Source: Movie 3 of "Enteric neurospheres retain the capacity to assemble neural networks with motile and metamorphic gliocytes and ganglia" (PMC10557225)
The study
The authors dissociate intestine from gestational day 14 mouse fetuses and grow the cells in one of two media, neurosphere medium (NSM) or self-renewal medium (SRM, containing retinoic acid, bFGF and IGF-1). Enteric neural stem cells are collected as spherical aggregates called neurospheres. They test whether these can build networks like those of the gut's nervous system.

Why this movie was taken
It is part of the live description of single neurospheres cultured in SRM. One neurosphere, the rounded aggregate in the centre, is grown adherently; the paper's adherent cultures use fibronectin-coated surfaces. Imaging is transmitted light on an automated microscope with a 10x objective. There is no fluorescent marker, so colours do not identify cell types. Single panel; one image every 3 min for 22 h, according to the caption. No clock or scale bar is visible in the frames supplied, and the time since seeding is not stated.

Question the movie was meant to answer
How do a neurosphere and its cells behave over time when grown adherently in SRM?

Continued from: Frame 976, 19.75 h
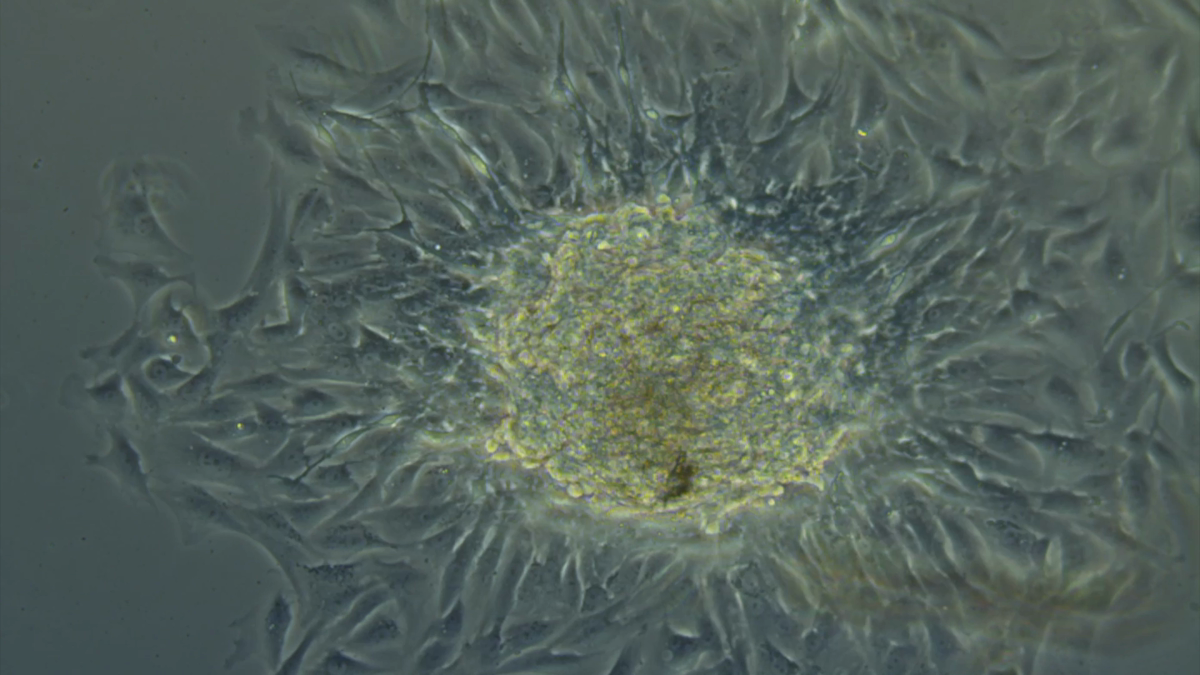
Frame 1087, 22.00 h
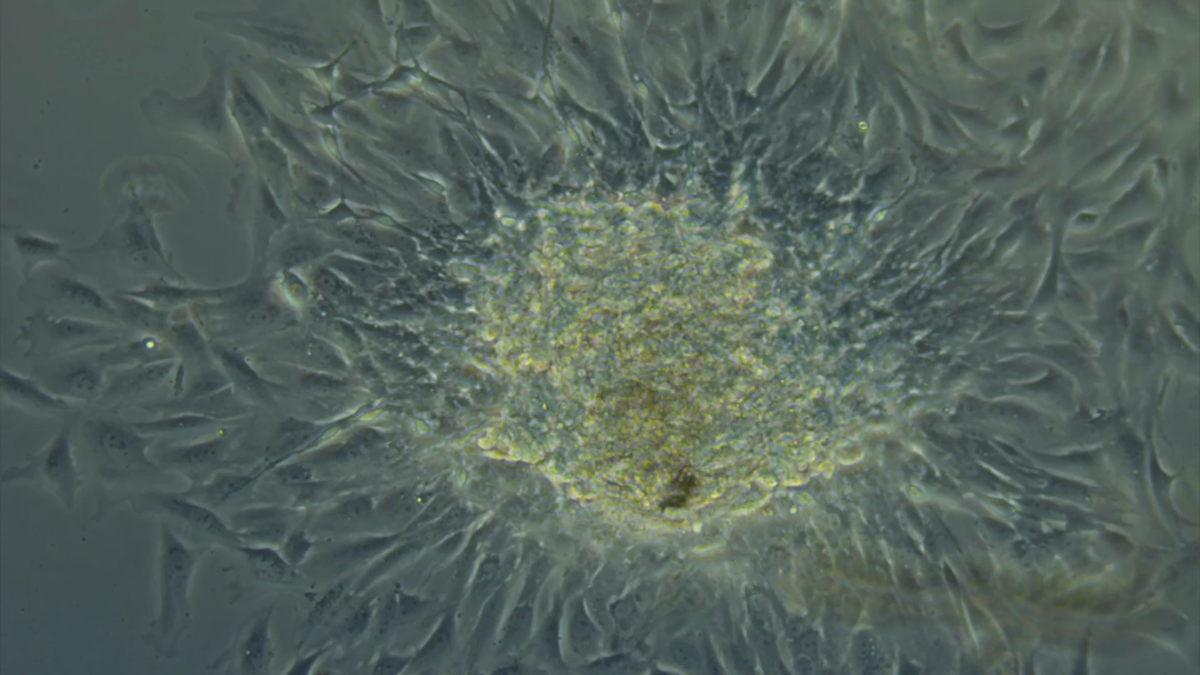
The neurosphere ends the movie still dispersing: its skirt pushes outward while the core loses definition at the shoulders. On the first flank the front advances steadily, overtaking the flat former leader, which hardly moves, and cells there spread apart as they enter bare substrate. The core's far shoulder thins and frays into skirt, while the lower rim stays crisp and rounded, so cohesion probably persists longest there.

A flat cell in the upper first flank draws in from about 20.2 h, splits into two bodies at 20.50 h, and both flatten side by side by about 20.7 h. This is division within the established skirt, so proliferation still accompanies emigration late in the movie.

The small branched cell I called stationary travels outward until about 21.25 h, keeping its processes, so its persistence is weaker evidence for a neuron. Slim cells above it form a line joined by thin processes from about 20 h and stay joined to the end while their bodies shift, and by about 21.1 h a process from one of them meets the branched cell. This is perhaps an incipient network, still only a few cells. Over 22 h, SRM with adhesion supports sustained emigration; no ganglion-like clusters form, and cell identities remain unproven.

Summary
The neurosphere starts as a compact aggregate held by cell-cell adhesion, with few cells attached (0 h). Its outer cells then grip the surface, presumably through integrins on fibronectin, flatten and crawl away. Single spindles leave by about 2.3 h, cells emerge around almost the whole rim by 5.5 h, and a nearly continuous skirt forms by 7.7 h. End-to-end strings appear at about 9.4 h, but one leader is free of its follower by about 11.6 h, so contacts are changeable.

The core widens fastest up to about 7.7 h, then more slowly, and its outline changes little after about 14.6 h. More light passes through its centre throughout, so it probably thins all along rather than in one late step, and its rim frays into skirt from about 15.4 h. By 22 h its footprint is roughly double the original, and the skirt runs beyond view on several sides. Emigration probably supplies most of the expansion, but migrants also divide: cells round up and split at about 6.2, 9.9 and 20.5 h, and probably at 11.3 and 12.2 h. The inner skirt stays crowded and radial while many outer cells broaden. From 13.5 h, slim cells with thin processes stand out among the flat ones.

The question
The movie answers this partly. It clearly shows that a neurosphere grown adherently in SRM attaches, sheds migrants and gradually flattens: compare 0 h with 5.47 h (radial exit), 12.46 h (full skirt) and 16.96–22 h (core thinning and fraying). Individual migrants elongate, broaden, divide, reverse and exchange neighbours.

It does not show whether they build an enteric-like network. Slim cells linked by thin processes near the upper first flank from about 20 h could be an incipient one, but no ganglion-like clusters form. The same paper's Movie 4, which starts from a sphere whose skirt has already formed in SRM, shows bright radial strands behind the migrating front; nothing as extensive appears here. Without markers, neurons, glia, progenitors and mesenchymal cells cannot be separated. In the paper's NSM movie the spheres stay compact and fuse, but that is not a matched control, so the medium's effect cannot be isolated.

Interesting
1. The leading edge on the first flank advances at a nearly constant pace, roughly one starting sphere width every 11 h between about 6 and 20 h, apart from a brief stall near 12–13 h. Undirected wandering should slow the front, so contact repulsion, crowding, division or continued supply may drive it outward. Moderate confidence; one flank, rough estimate. Test by tracking labelled nuclei with and without a division blocker.

2. The core disperses unevenly: its shoulders fray by 19.75–22 h while the lower rim stays crisp. Local differences in adhesion, cell type or thickness could explain this. The asymmetry is clear, its cause is not. Test with cadherin, integrin and lineage staining, plus confocal height maps.

3. A dark patch near the lower pole persists from 0 to 22 h, looking sharper as the core thins. It could be dead cells, pigment or trapped debris. Its persistence is fairly certain, its identity unknown. Test with a viability dye, caspase staining and sectioning.

